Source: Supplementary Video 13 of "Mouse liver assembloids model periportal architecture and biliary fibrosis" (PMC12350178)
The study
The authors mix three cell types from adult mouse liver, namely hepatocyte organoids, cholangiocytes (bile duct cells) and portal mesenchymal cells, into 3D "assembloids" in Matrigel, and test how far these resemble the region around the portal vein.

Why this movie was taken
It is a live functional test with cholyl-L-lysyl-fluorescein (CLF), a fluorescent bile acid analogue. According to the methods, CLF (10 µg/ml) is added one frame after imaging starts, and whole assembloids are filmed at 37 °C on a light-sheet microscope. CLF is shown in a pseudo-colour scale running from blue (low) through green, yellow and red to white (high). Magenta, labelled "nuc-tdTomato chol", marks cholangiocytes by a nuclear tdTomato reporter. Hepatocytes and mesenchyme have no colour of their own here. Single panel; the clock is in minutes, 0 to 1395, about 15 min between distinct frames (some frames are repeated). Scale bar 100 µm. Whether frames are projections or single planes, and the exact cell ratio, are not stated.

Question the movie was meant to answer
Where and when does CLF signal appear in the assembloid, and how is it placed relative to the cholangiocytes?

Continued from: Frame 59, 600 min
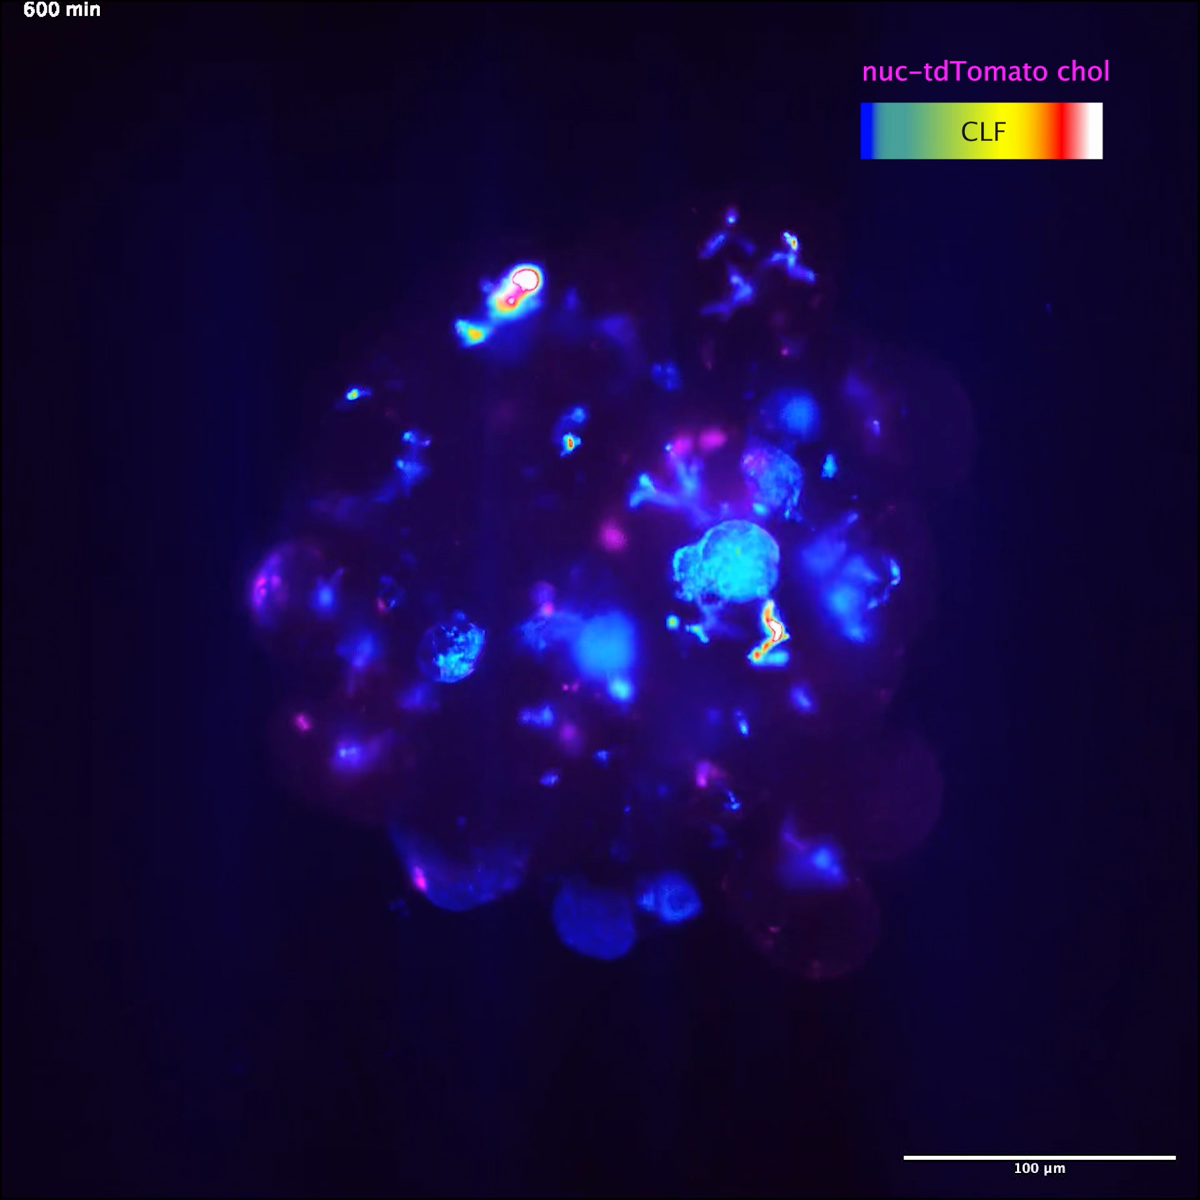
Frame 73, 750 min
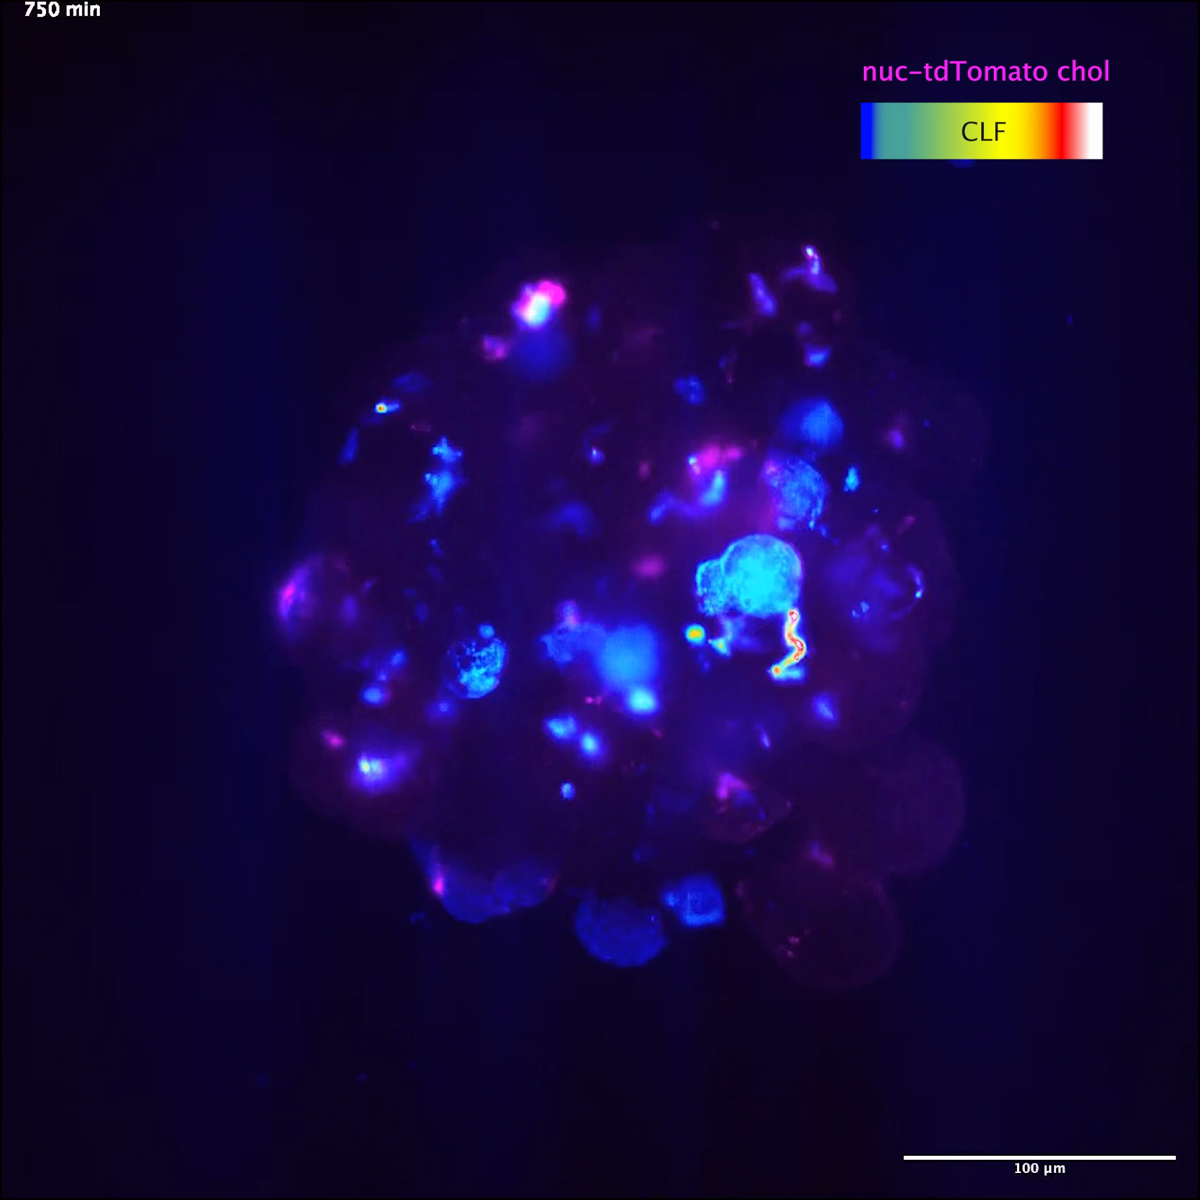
The two-lobed edge lumen is now losing CLF, after hours of filling. Its small arm dims first, by 630 min while the lobes are still saturated, and the lobes then decline from 645 min, most steeply between 690 and 705 min. Leakage or drainage outpacing export would fit, although continuing drift could be carrying it out of focus. My reading of it as well sealed holds only until about 630 min. The bent canaliculus-like structure stays full but narrower, apart from a brief dip at 720–735 min, and the compact spot on the neighbouring branch grows, so the decline is local.

As CLF falls, tdTomato-channel signal remains in the lobes and at the arm's former site. This channel has been rising across the whole assembloid, even in edge cells with almost no CLF, while total CLF is flat. Accumulating autofluorescence therefore fits better than nuclei or CLF bleed-through.

Among the cholangiocytes, the CLF fork first strengthens, to about 660–690 min. Its outer arm then fades by 750 min, leaving the inner arm as a short bent strand, no dimmer than before, against the tdTomato nuclei. A small CLF spot between the granular patch and granular body vanishes by 735 min. CLF may be held longest at the cholangiocyte contact, but no front moves toward it, so delivery remains unproven.

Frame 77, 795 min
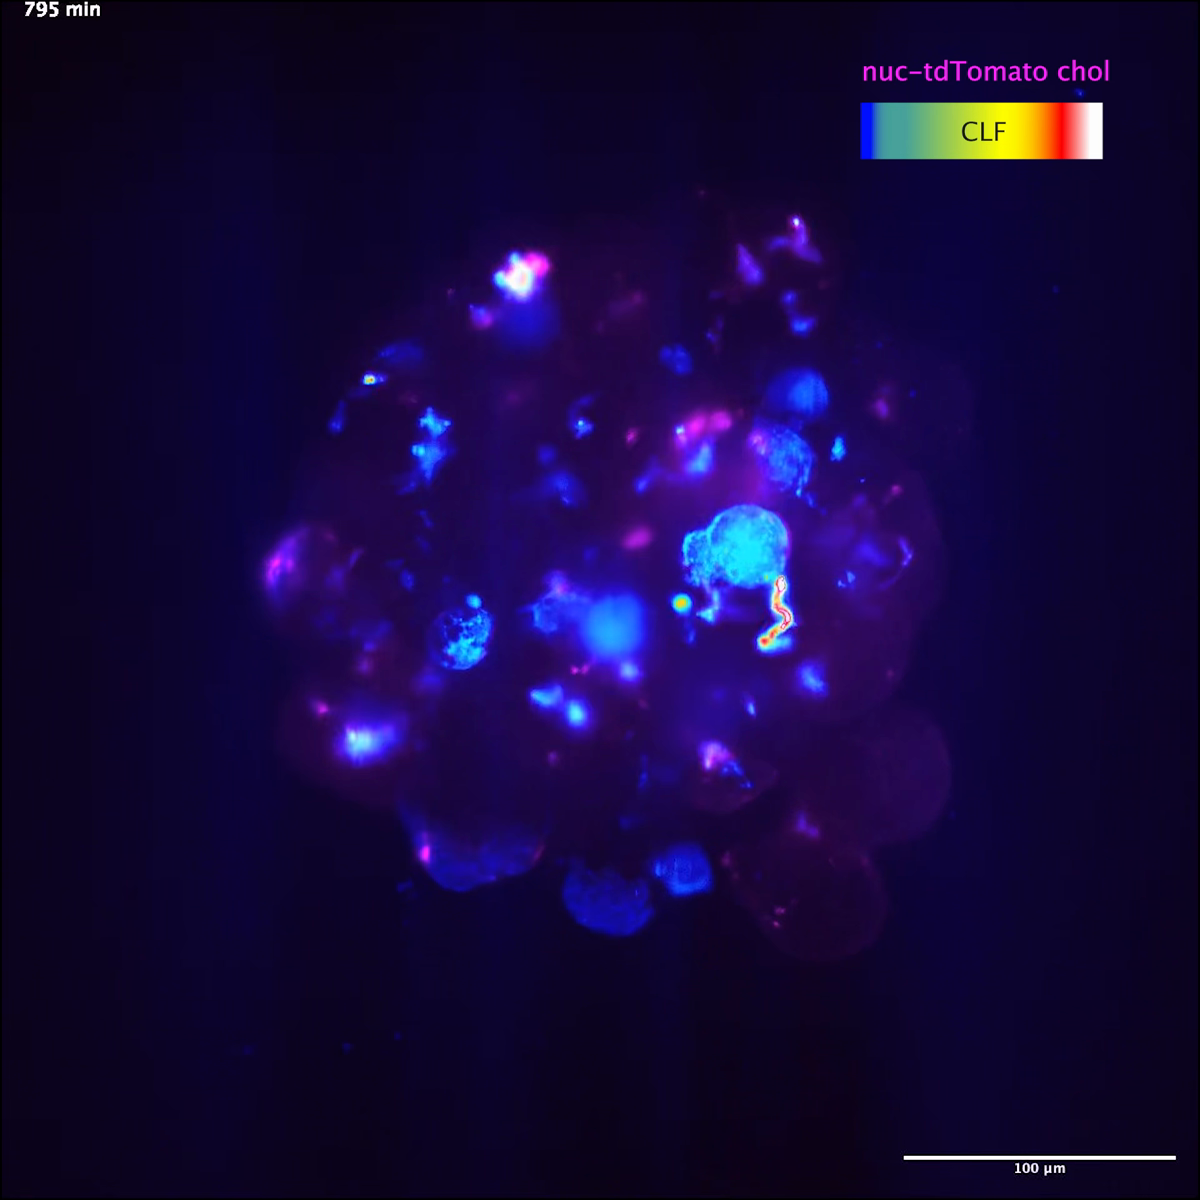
Hepatocytes still supply CLF to some small lumens more than 13 hours in, while others lose it. The bent canaliculus-like structure stays saturated, and by 795 min its upper end, against the granular body, is broader and fuller. The granular body does not change with it, so they still behave as separate compartments.

The two-lobed edge structure reverses its decline: CLF strengthens and spreads into the part where tdTomato-channel signal had dominated, most clearly in the last step. My slow-leakage explanation at 750 min therefore looks incomplete; refilling or a depth shift could restore the signal, and its whiteness partly reflects overlap of the two channels. In that same step, the long-lasting hot spot beside the blurred central domain fades sharply without the domain brightening, so emptying into it is unsupported, and loss of focus remains possible.

Among the cholangiocytes, the bent strand fades further beside stable tdTomato nuclei. The adjacent granular patch does not gain CLF, so contact outlasts the dye, with delivery still unproven.

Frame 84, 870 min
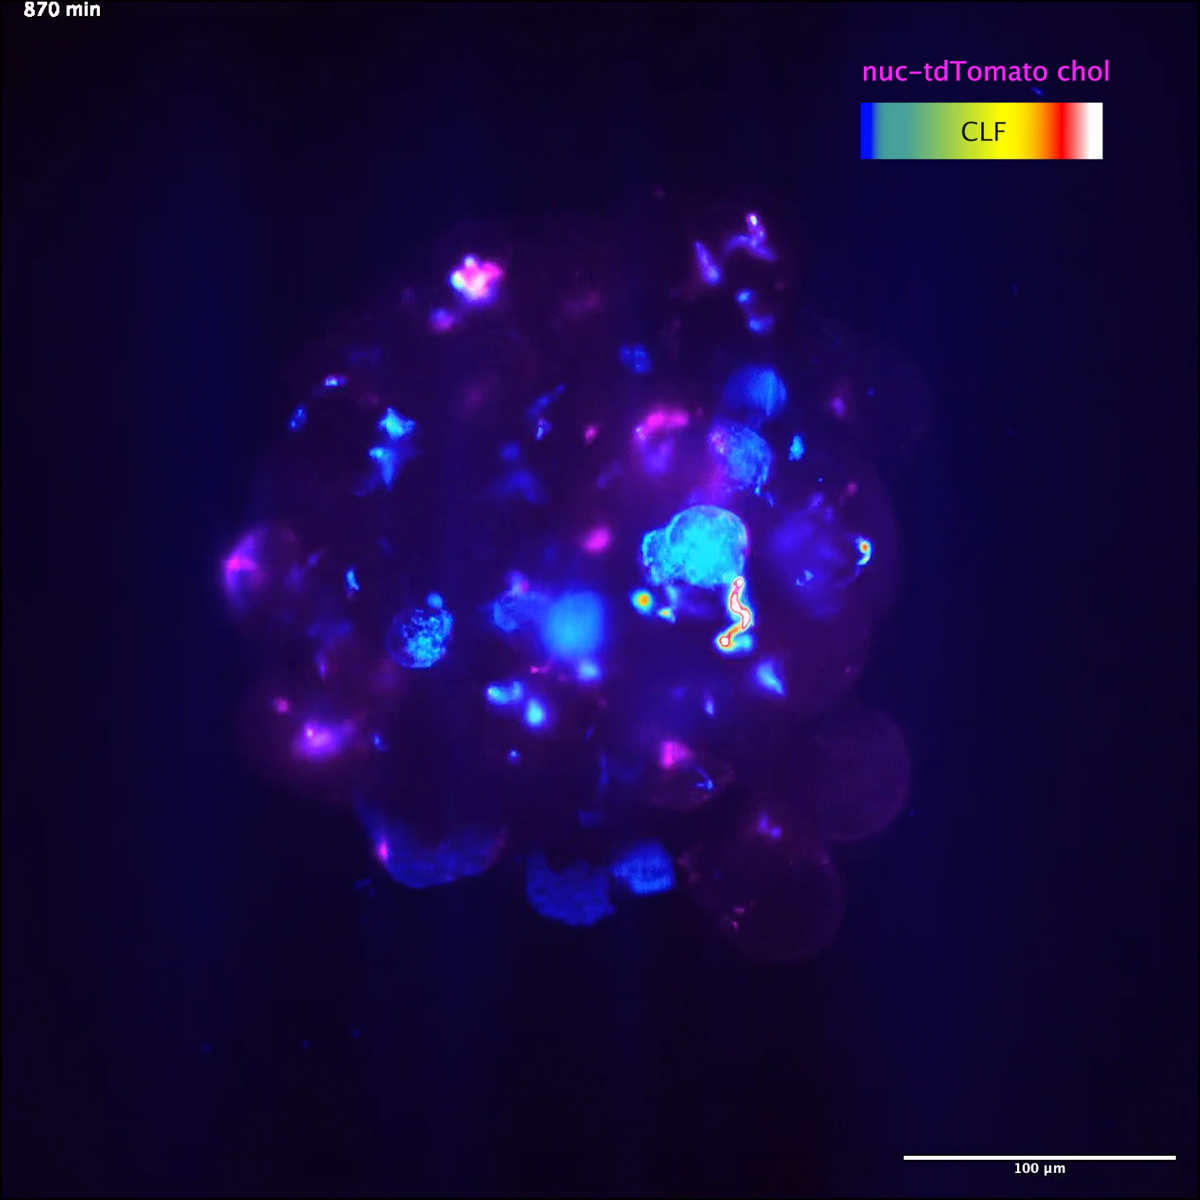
Hepatocytes are probably still exporting CLF more than 14 hours in, as one lumen fills while others empty. At the assembloid's edge beyond the granular body, a curved canaliculus-like structure, previously a faint tdTomato-channel trace, gains clear CLF by 840 min and has a hot spot by 870 min. Because the curve was already visible, local filling is more likely than new structure entering view. The bent canaliculus-like structure stays saturated, and the neighbouring branch's spot strengthens, with a second small one appearing beside it.

Among the cholangiocytes, the CLF strand recovers to a peak at 825 min, so its fading at 795 min was not final, then falls at 840 min and almost vanishes by 855 min. tdTomato-channel signal remains at that site and the granular patch does not brighten, so bile acid may have leaked, drained or been reabsorbed, but its destination is not visible. Two edge structures, including the two-lobed one, also lose CLF and leave tdTomato-channel signal. Continued sideways drift keeps a depth shift possible.

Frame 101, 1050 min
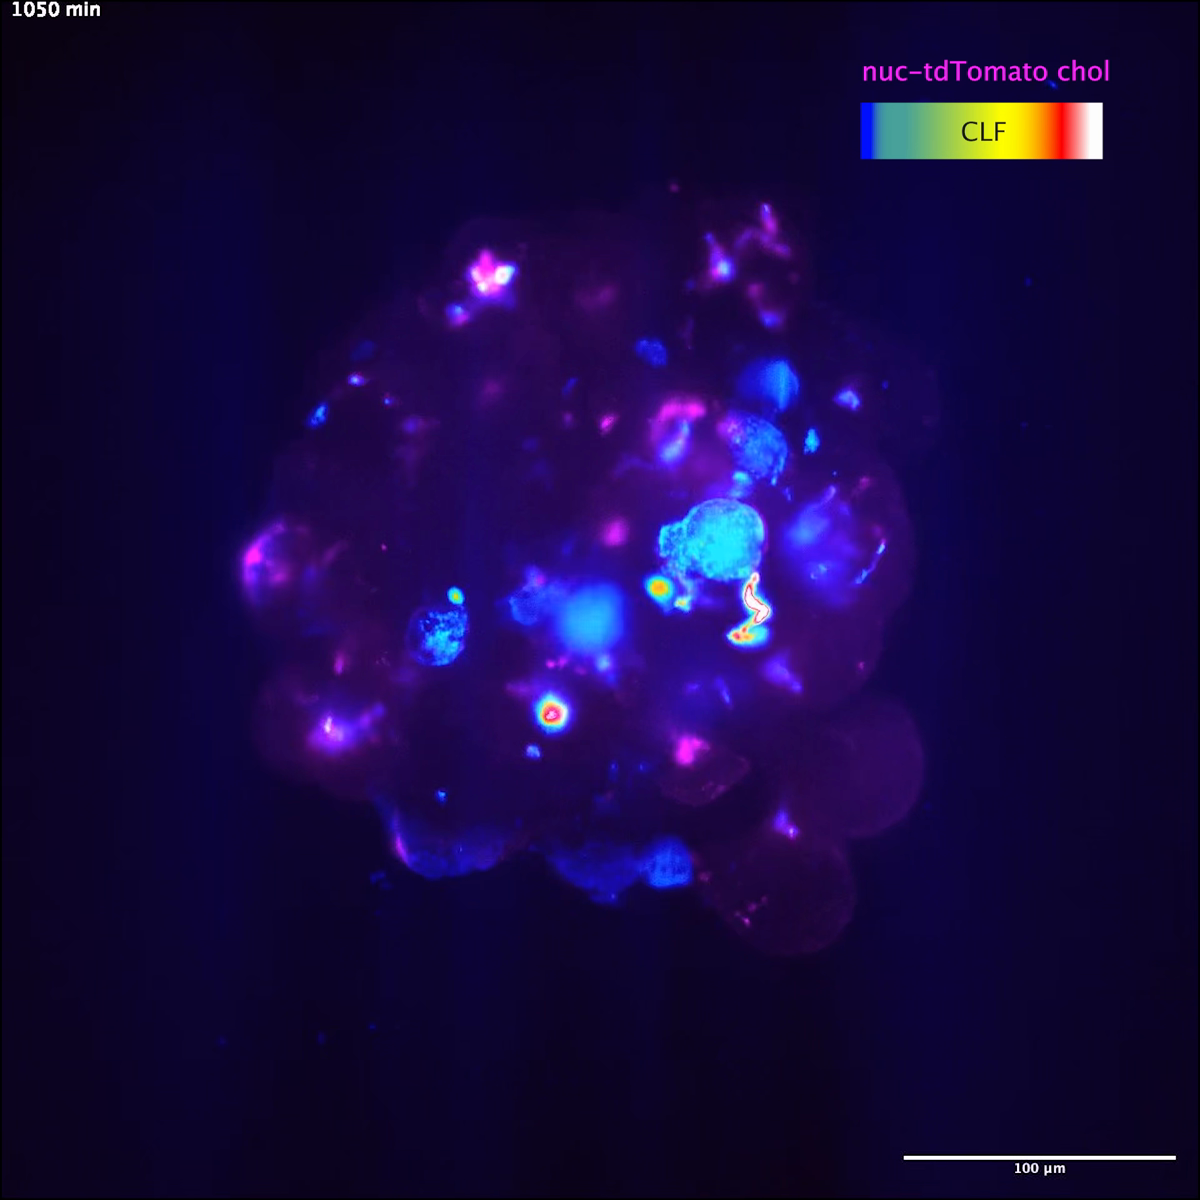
Hepatocytes probably still export CLF after 17 hours, and individual lumens continue to empty and refill. The bent canaliculus-like structure is still full at 915 min, loses nearly all its CLF within one step by 930 min, leaving its tdTomato-channel trace, is partly refilled by 945 min and back to its former level by about 1035 min. Its neighbours barely change during the loss, so contraction or leakage fits better than a depth shift. The slow refill suits export into an emptied lumen, and the granular body does not gain what is lost.

Below the blurred central domain, one compact spot brightens progressively from 900 min to near saturation at 1050 min as its companions fade. This suggests sustained local export or concentration, while a distant branched structure is lost between 1005 and 1050 min.

Among the cholangiocytes, a CLF strand recovers gradually from 885 min, is clear again by 930–945 min and persists between tdTomato nuclei, so its 855 min loss was not final. A small CLF spot also returns between the granular patch and granular body, but no continuous path is visible. Both returns begin before the assembloid shifts sideways at 930–960 min, so that shift does not explain them; delivery into a duct lumen remains unproven.

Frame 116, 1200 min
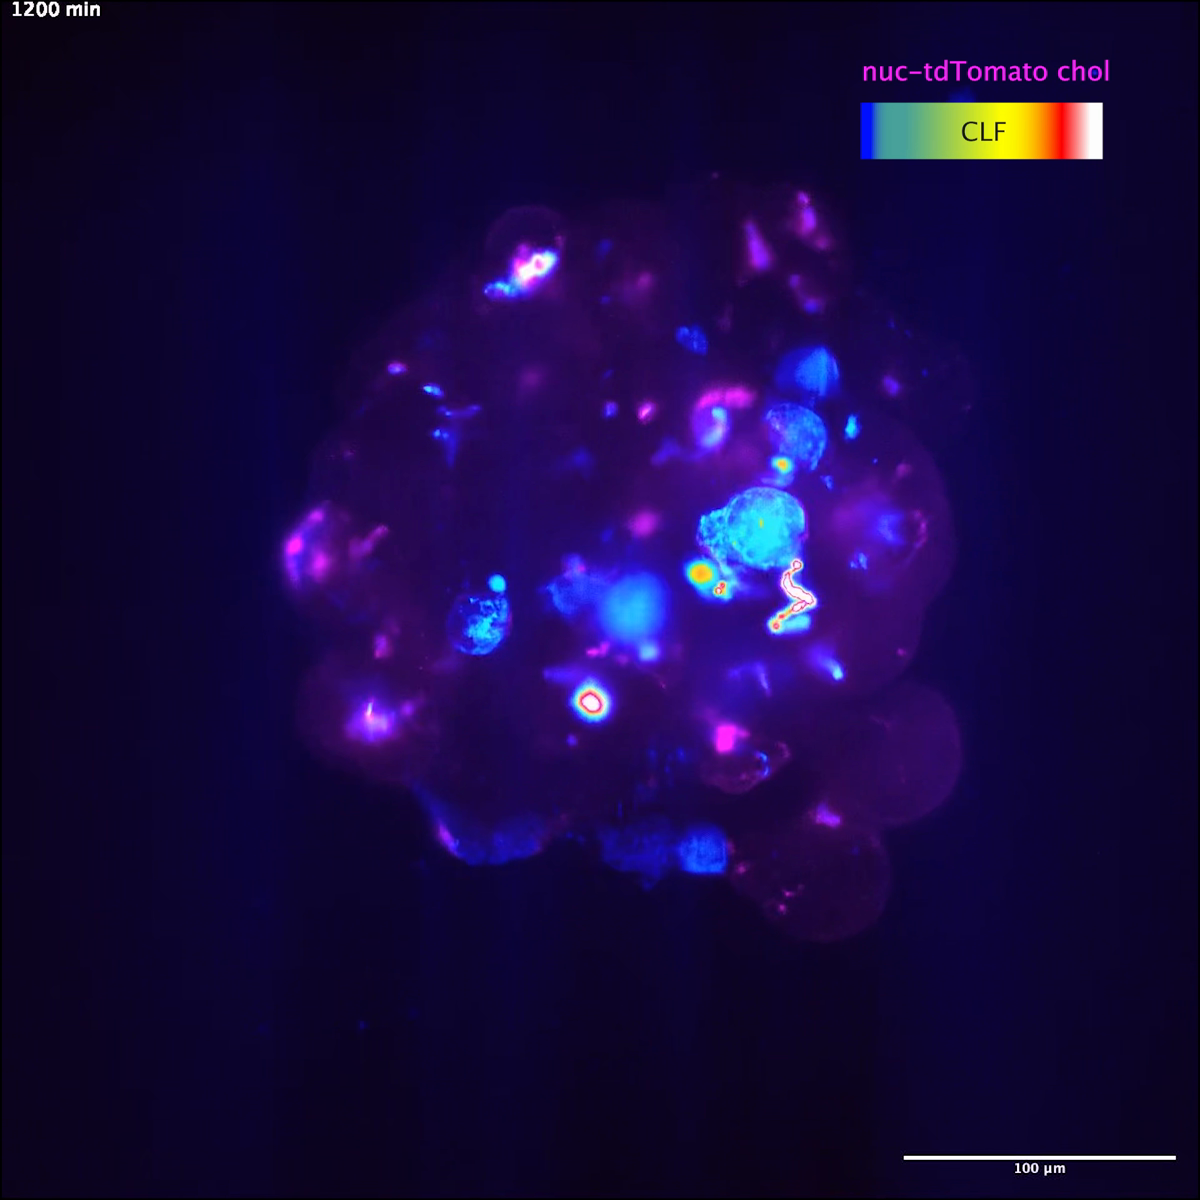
Hepatocytes probably still concentrate CLF in selected small lumens 20 hours in. The compact spot below the blurred central domain now saturates across its core, and the bent canaliculus-like structure stays full, so the repeated emptying seen earlier does not recur. Beside the neighbouring branch's main spot, the smaller one becomes hot by 1200 min.

The small CLF spot between the granular patch and granular body strengthens mainly from 1125 to 1155 min, then holds. A sealed lumen may be filling close to the cholangiocytes, but neither flanking body brightens and no continuous path appears. Among the tdTomato nuclei, the curved CLF strand persists; delivery remains unproven.

The two-lobed edge structure loses CLF until about 1110–1140 min, then regains it with its small arm by 1200 min. Refilling is possible, but a rounded cell outline emerges around it as distant edge branches and the curved structure lose CLF, so a depth shift could explain these opposite changes.

